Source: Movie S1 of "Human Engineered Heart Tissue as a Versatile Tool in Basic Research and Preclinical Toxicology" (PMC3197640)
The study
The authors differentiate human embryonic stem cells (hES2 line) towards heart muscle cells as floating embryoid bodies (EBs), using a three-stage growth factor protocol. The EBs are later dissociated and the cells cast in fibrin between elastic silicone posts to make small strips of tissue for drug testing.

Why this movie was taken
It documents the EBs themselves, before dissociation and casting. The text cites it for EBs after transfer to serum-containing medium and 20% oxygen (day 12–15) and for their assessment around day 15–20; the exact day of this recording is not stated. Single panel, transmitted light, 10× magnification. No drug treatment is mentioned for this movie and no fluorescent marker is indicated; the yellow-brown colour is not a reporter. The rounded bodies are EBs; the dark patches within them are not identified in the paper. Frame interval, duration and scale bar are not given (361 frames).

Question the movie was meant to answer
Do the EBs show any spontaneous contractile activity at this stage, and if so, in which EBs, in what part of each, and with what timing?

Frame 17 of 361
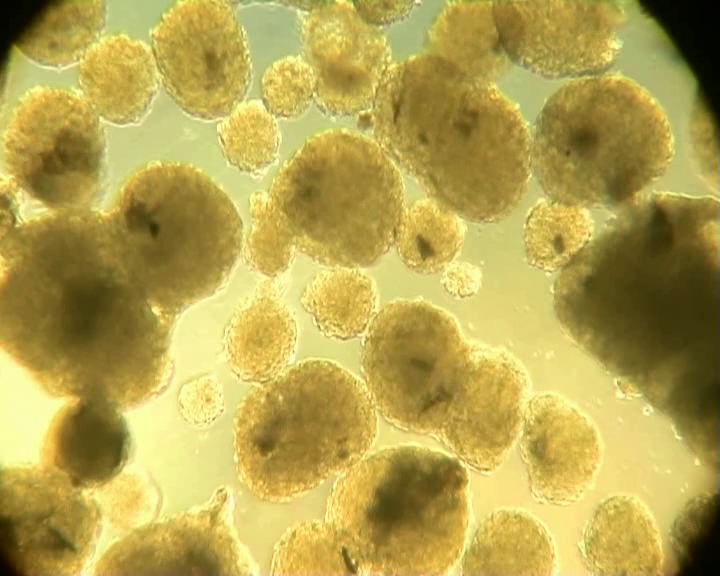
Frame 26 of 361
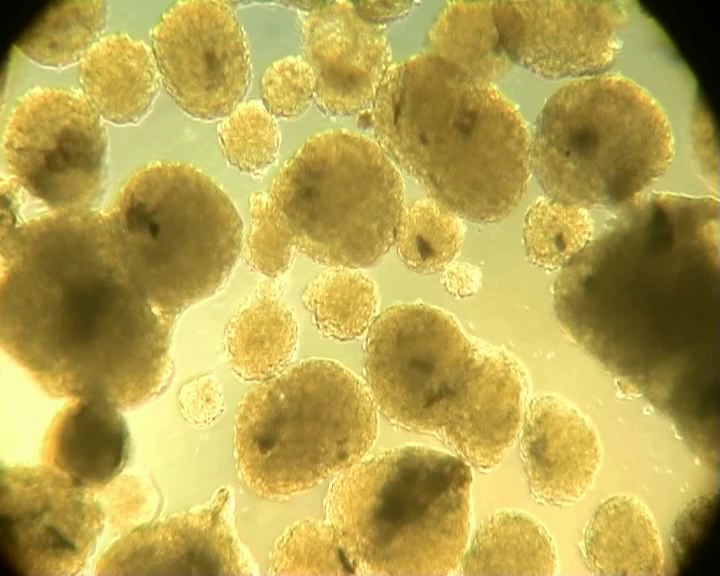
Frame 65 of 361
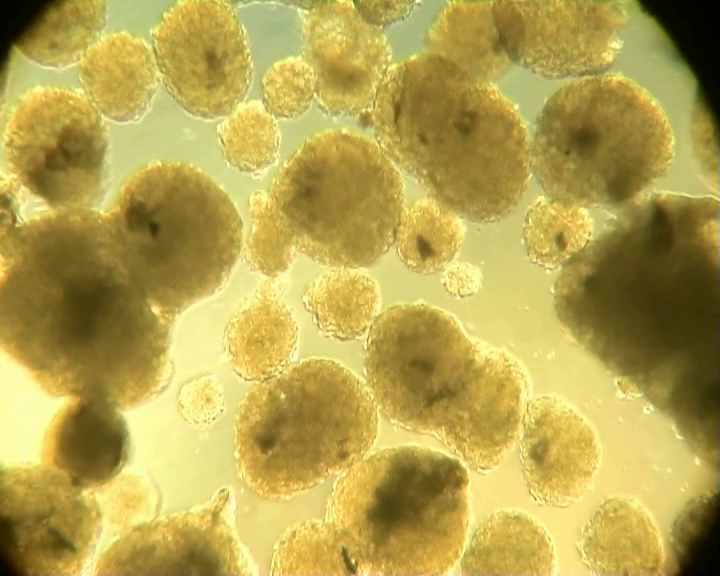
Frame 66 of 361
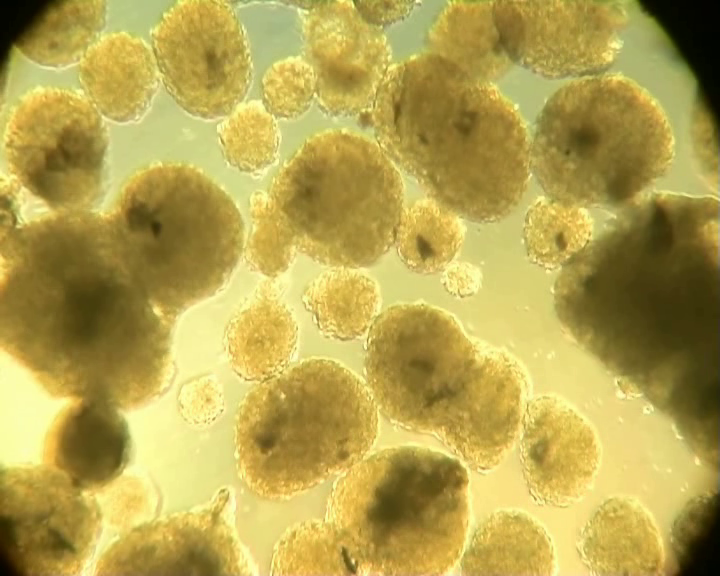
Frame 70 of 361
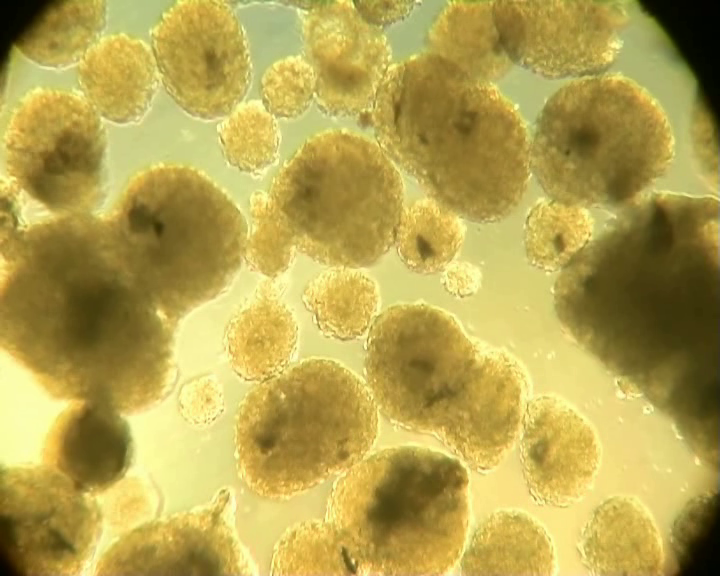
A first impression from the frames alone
The oval body's delay behind the pair grows unevenly, as weak sub-capture coupling might produce. Noted onsets are 8, 88, 167, 245, 321 for the pair and 15, 96, 179, 262, 345 for the oval body. Delays are 7, 8, 12, 17 and 24 frames. Independent steady oscillators would drift by equal steps, but the steps are 1, 4, 5 and 7. The oval body's shortest interval (81, then about 83) is the one in which the pair's nudge arrives only a few frames before its own beat. My notes took drift to argue against effective coupling. Drift rules out capture, but not weak electrotonic or stretch-mediated pulling. The differences are close to the onset reading error, and the pair's own shortening intervals explain much of the later widening.

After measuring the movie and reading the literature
Touching heart bodies drift apart without detectable pull
Two touching clumps of beating human heart cells drift out of step at a growing rate over five beats, mostly because one of them speeds up, and the short film gives no clear sign that either changes the other's rhythm.

The tests that would settle coupling, separating the bodies or recording hundreds of beats, cannot be run on this movie. What follows concerns one contact between two bodies and five beats of each.

Human embryoid bodies carry their own pacemakers, so two that touch may beat together, pull weakly on each other, or ignore each other. The first reader saw the oval body fall behind a two-lobed pair by uneven steps and suggested a weak pull.

I measured motion in small windows on both bodies, removed common image motion and took the half-rise of each twitch as its onset. The delay grows from 6.7 to 23.7 frames in steps of about 2.5, 2.7-2.9, 4.6-4.9 and 6.8. The last two steps are larger beyond error; the first two cannot be told apart. The reader's first step of 1 and 81-frame interval are not supported. The oval's second beat starts on top of the pair's relaxation and is the weak point: injected shifts there were recovered to only about 60%, and another estimate put it at 99.2, which would make the steps 3.9, 1.5, 4.6 and 6.8.

The pair speeds up in order, from 79.7 to 76.6 frames, and supplies about three quarters of the step growth. The oval averages about 82.1 over two cycles, then 82.2-82.5, then 83.4. So one of four oval intervals differs, by 1.5%, when the pair's beat falls at phase 0.72 rather than 0.80-0.89. That may be a phase effect or ordinary jitter; phase and time run together.

Other rhythms in the dish vary by 0.3-9%. Steps as uneven occur in 11 of 21 pairings of other bodies and a monotone series in 3 of 21, but both together in only 2 of 21, and in 2.6% of shuffled draws. This speaks somewhat against pure jitter; a slow trend, as in 3 of 10 other rhythms, would account for it.

I infer two effectively independent pacemakers, at about 0.8. The cause of the acceleration is untested, and so is the passive nature of the nudge, since the oval deforms as much when nudged as when beating. A contact chain that shares one rhythm was dropped as a control because two members may simply be carried.

Figures 1-4, Table 1 and Figures S1-S3 show no timing between embryoid bodies. Independent drift of uncompressed human cardiac spheroids is already reported (PMC8313529); only direct contact is different here. The second movie cannot test it. The finding is ordinary and scores low.

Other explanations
(1) Weak sub-capture pull of the oval by the pair (about 0.10). For: contact, a displacement at 5 of 5 pair beats, and 1 of 4 oval intervals longer when the pair's beat falls at phase 0.716. Against: no resolved change over phases 0.80-0.89; the one change is 1.5%, inside the dish's CVs; phase is confounded with time. In human iPSC spheroids late stimuli shorten the cycle, but those stimuli were depolarising, not weak nudges, so this is only a guide. (2) Pull on the pair by the oval or by the dark body below it (about 0.08). For: 4 of 4 pair intervals fall in order as the oval's beat moves from phase 0.08 to 0.22; the dark body passes through the pair's phase, -10.8 to +11.4 frames. Against: confounded with time, and contact with the dark body was not established; other rhythms trend too. (3) Reading error as the whole effect (about 0.02). It explains the first step of 1 and the short interval, and could even remove strict growth between steps 1 and 2, but steps 3 and 4 do not involve beat 2 and exceed error.

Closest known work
PMC8313529 (opened in passages), the nearest: two uncompressed human iPSC cardiac spheroids beat independently, one phase repeatedly overtaking the other, and synchronise on compression. Same: two human cardiac spheroids drifting. Differs: theirs had no direct contact. What is left here is drift during contact, in one pair over five beats. PMC8178324 (opened in passages): hES cardiomyocyte clusters pushed together share one rhythm when recorded 3 days later and separate when cut. Same: contact. Differs: captured; contact age here is unknown. PMC12900431 (opened in passages): phase response curves of hiPSC-CM spheroids driven by optogenetic partners; spontaneous frequency varied by about 18.5% across the experiment. Same: framework and rate variation. Differs: controlled stimuli. PMC5797104 (abstract only): theory of mechanical entrainment, including an unentrained regime.

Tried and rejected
Overlapping-window errors: too small, replaced by non-overlapping windows. Internal-strain onsets: noisy at beat 2 (99.2). Pair-oval interval correlation (r = -0.75, n = 4): too few beats. Affine deformation to tell nudge from own beat: failed. Top-left contact chain as a proof of capture: three bodies share a 57-58 frame rhythm with lags up to about 1.1 frames, but two of them (B and D) move mostly as rigid bodies (1.5-2.6 px against 0.4-1.0 deformation), so they may be carried by body C; I no longer use it as evidence of capture. Real time was not used because the frame interval is not given.

